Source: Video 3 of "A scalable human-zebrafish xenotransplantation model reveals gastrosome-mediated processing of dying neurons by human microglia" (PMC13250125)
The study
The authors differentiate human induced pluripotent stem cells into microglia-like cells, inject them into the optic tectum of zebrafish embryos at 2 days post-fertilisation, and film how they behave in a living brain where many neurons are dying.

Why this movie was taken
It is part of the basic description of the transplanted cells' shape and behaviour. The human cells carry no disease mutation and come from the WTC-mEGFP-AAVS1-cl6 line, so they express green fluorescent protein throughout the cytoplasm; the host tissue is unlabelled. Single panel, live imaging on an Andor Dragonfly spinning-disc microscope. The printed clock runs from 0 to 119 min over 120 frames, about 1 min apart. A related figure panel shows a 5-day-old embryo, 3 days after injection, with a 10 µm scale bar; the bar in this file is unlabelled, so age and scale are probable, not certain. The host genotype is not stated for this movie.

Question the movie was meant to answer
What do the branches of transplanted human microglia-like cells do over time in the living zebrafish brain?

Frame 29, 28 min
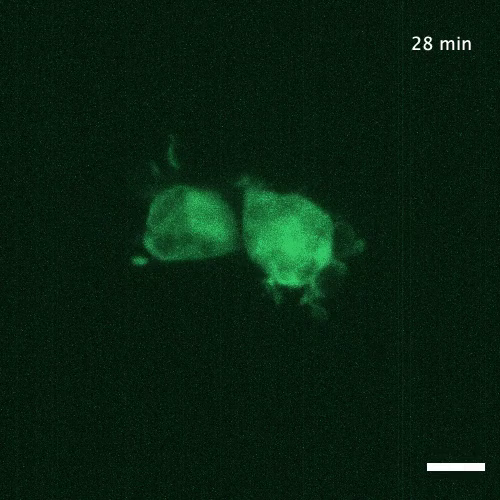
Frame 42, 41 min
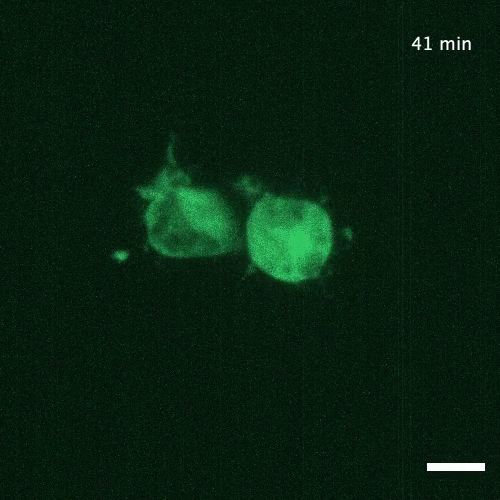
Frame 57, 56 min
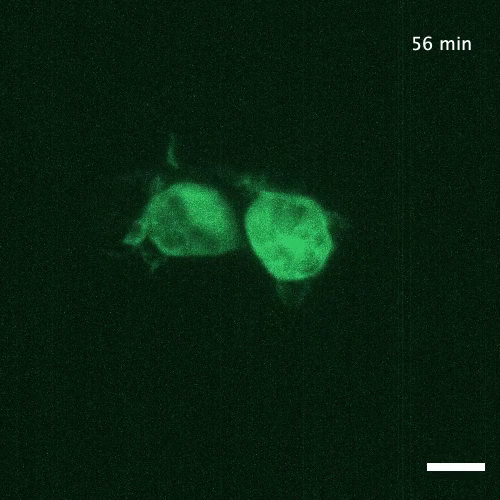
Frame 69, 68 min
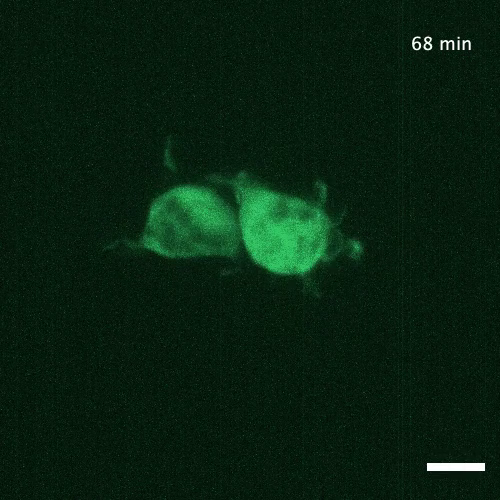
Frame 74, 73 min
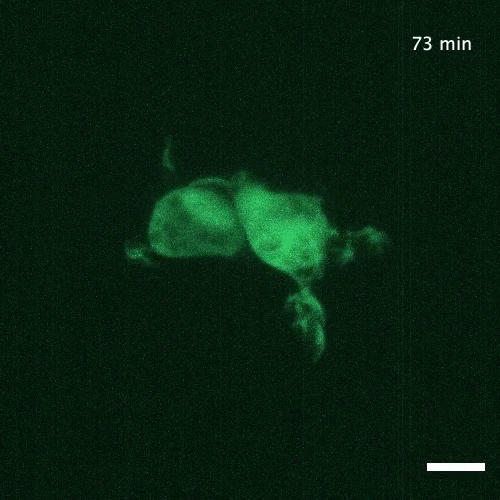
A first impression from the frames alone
Rimmed, cup-like loops reopen three times at nearly the same tissue position over about 50 min. Seen: a crescent round a dark space at 28-31 min, a thin closed-looking ring about 4-5 µm wide at 64 min, and a faint ring at about 75-78 min all lie within roughly 1-2 µm of each other by eye (if the bar is 10 µm). Spikes also rise from this corner at 34-37 min. The notes treat each loop as a separate ruffle. Inference: the cell may be returning to one unlabelled object, or it may have an intrinsic ruffling hotspot at that corner. Established: the cited zebrafish work reports that many cups on dying neurons are aborted, so repeated attempts on one target are plausible. The movie does not show whether anything is there.

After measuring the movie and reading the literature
Transplanted microglia's rimmed loops around unlabelled gaps
In one movie, one human microglia-like cell in a fish brain forms rims around a roughly 4–5 µm dark gap at one corner on three occasions, only one of them a clear ring, while looping more often on its neighbouring side; with no tissue label the movie cannot show whether it returns to an object.

Transplanted human microglia-like cells constantly push out thin sheets and branches. Does one cell's lower right corner show something more, three returns to one spot? First, the limit: nothing but these cells is labelled, so whether an object sits there cannot be tested here, and the one test that could separate a place in the tissue from a place on the cell was not decisive.

The loops are there: 3 of 3 are visible, in one cell of one movie, though only 1 of 3 is a clear ring. A crescent surrounds a dark space at frames 28-32, a nearly complete ring appears at 63-66, and a faint partial rim at 78-81. The best frames have outer rims 94-100% lit at 65-66, but at most 78% in the first episode and 61% in the third. Fitted diameters are 3.4-5.2 µm, taking the bar as the 10 µm of Fig. 2B.

The three positions agree to 1.3 µm relative to a static green sliver and 1.4 µm relative to the cell. Refined centres wander about 2 µm within the first episode alone, and the sliver may not be fixed to tissue. Nor is the corner special: over the same 56 frames a strict detector finds loops in 35 frames at the right edge, 14 at the bottom and 2 at the corner, against 13 at the corner by eye. With two or three loops per time window, an equally tight triple arises by chance in 5-17% of simulations.

One measurement favours a real object: at frames 61-92 the core is more contrasted with its surround than 99% of brightness-matched positions. The site was chosen after looking, and the right edge fails the same test (20th percentile). Three more speak against one solid object: the body partly covers the spot through frame 40, even during the first loop; the core is dim, not empty; and little outlines it after frame 91. Depth projected into one plane may explain some of this.

The simplest account is a cell wrapping sheets round unlabelled neighbours or gaps. A dying target or a cell-fixed ruffling site remain possible; the cause is untested.

The more interesting reading is already in print. In Video 7 of the same paper a cell cups one labelled dying neuron, lets go and cups it again, and the text says this often happens. Zebrafish microglia abort about 40% of cups. Repeating this one-minute filming with the paper's dying-neuron label, plus a label for living neurons, would decide it.

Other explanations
(1) Repeated attempts on one dying neuron, about 20%. For: size close to the paper's about 5 µm phagosomes, one high-quality cup at 65-66, and 1 of 4 other movies shows the behaviour. Against: no label, no enclosed cargo seen drawn in, 2 of 3 rims fail the strict test, the body partly covers the spot early. Test needed: dying-neuron label; cannot be run here.
(2) Ruffling hotspot fixed to the cell, about 15%. For: cell-frame tightness (1.39 µm) is close to tissue-frame (1.28 µm); right-edge loops are equally tight in both (whole movie rms 10.2 v 10.5 px; frames 27-82 9.3 v 9.1, uncorrected image 8.8). Against: right-edge loops do not follow the body edge (sd of x 13.1 px relative to the edge v 7.0 to the sliver), though that edge measure jumps late when a protrusion is included in the mask.
(3) Chance overlap with after-the-fact choice, about 5% alone. One random triple on an arc matched to the loop sites lies within 1.6 µm with p = 0.008; but with 2-3 loops per window some such triple arises in 5-17% of simulations, and 8.3% of 385 triples of detected loops from the three windows are that close.
Image artefact is unlikely: no duplicated frames, no clipping in sampled frames, smooth drift.

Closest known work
Nearest: PMC13250125 (source, opened): same transplanted cells, aborted cup then re-engagement of the same labelled dying neuron (Fig. 2H, Video 7); differs in having the target labelled and 5 min steps. PMC9674339 (opened at passages): zebrafish microglia start about 10 cups per hour on apoptotic cells and about 40% are aborted, citing Mazaheri 2014; the passages read make no claim about reopening at one position. PMC7948798 (opened at passages): macrophage cups in vitro arise from ruffles that roll over known particles and readily retract. PMC4553390 (not opened): microglia engulfing dying neurons in zebrafish spinal cord. Left as new: only this undescribed, unlabelled site in Video 3, which adds no new kind of behaviour.

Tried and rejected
Correction to my first version: it stated that 48% of detector hits were unchecked; that figure had no basis and is withdrawn. The spacing 'about half an hour' was also wrong; it is 35 and 14 min.
Early sliver tracks failed because the template or search rows lay below most of the sliver; redone in a check. A first ring detector returned nothing, apparently timing out. The next returned its cap of four hits in every frame and was discarded as unspecific. The strict version finds the loop at 65-66 but misses the weaker corner loops, so it has false negatives as well as unchecked hits. Right-edge anchoring to tissue or cell was not decisive. Exclusion contrast was high at the corner but not at the right edge.

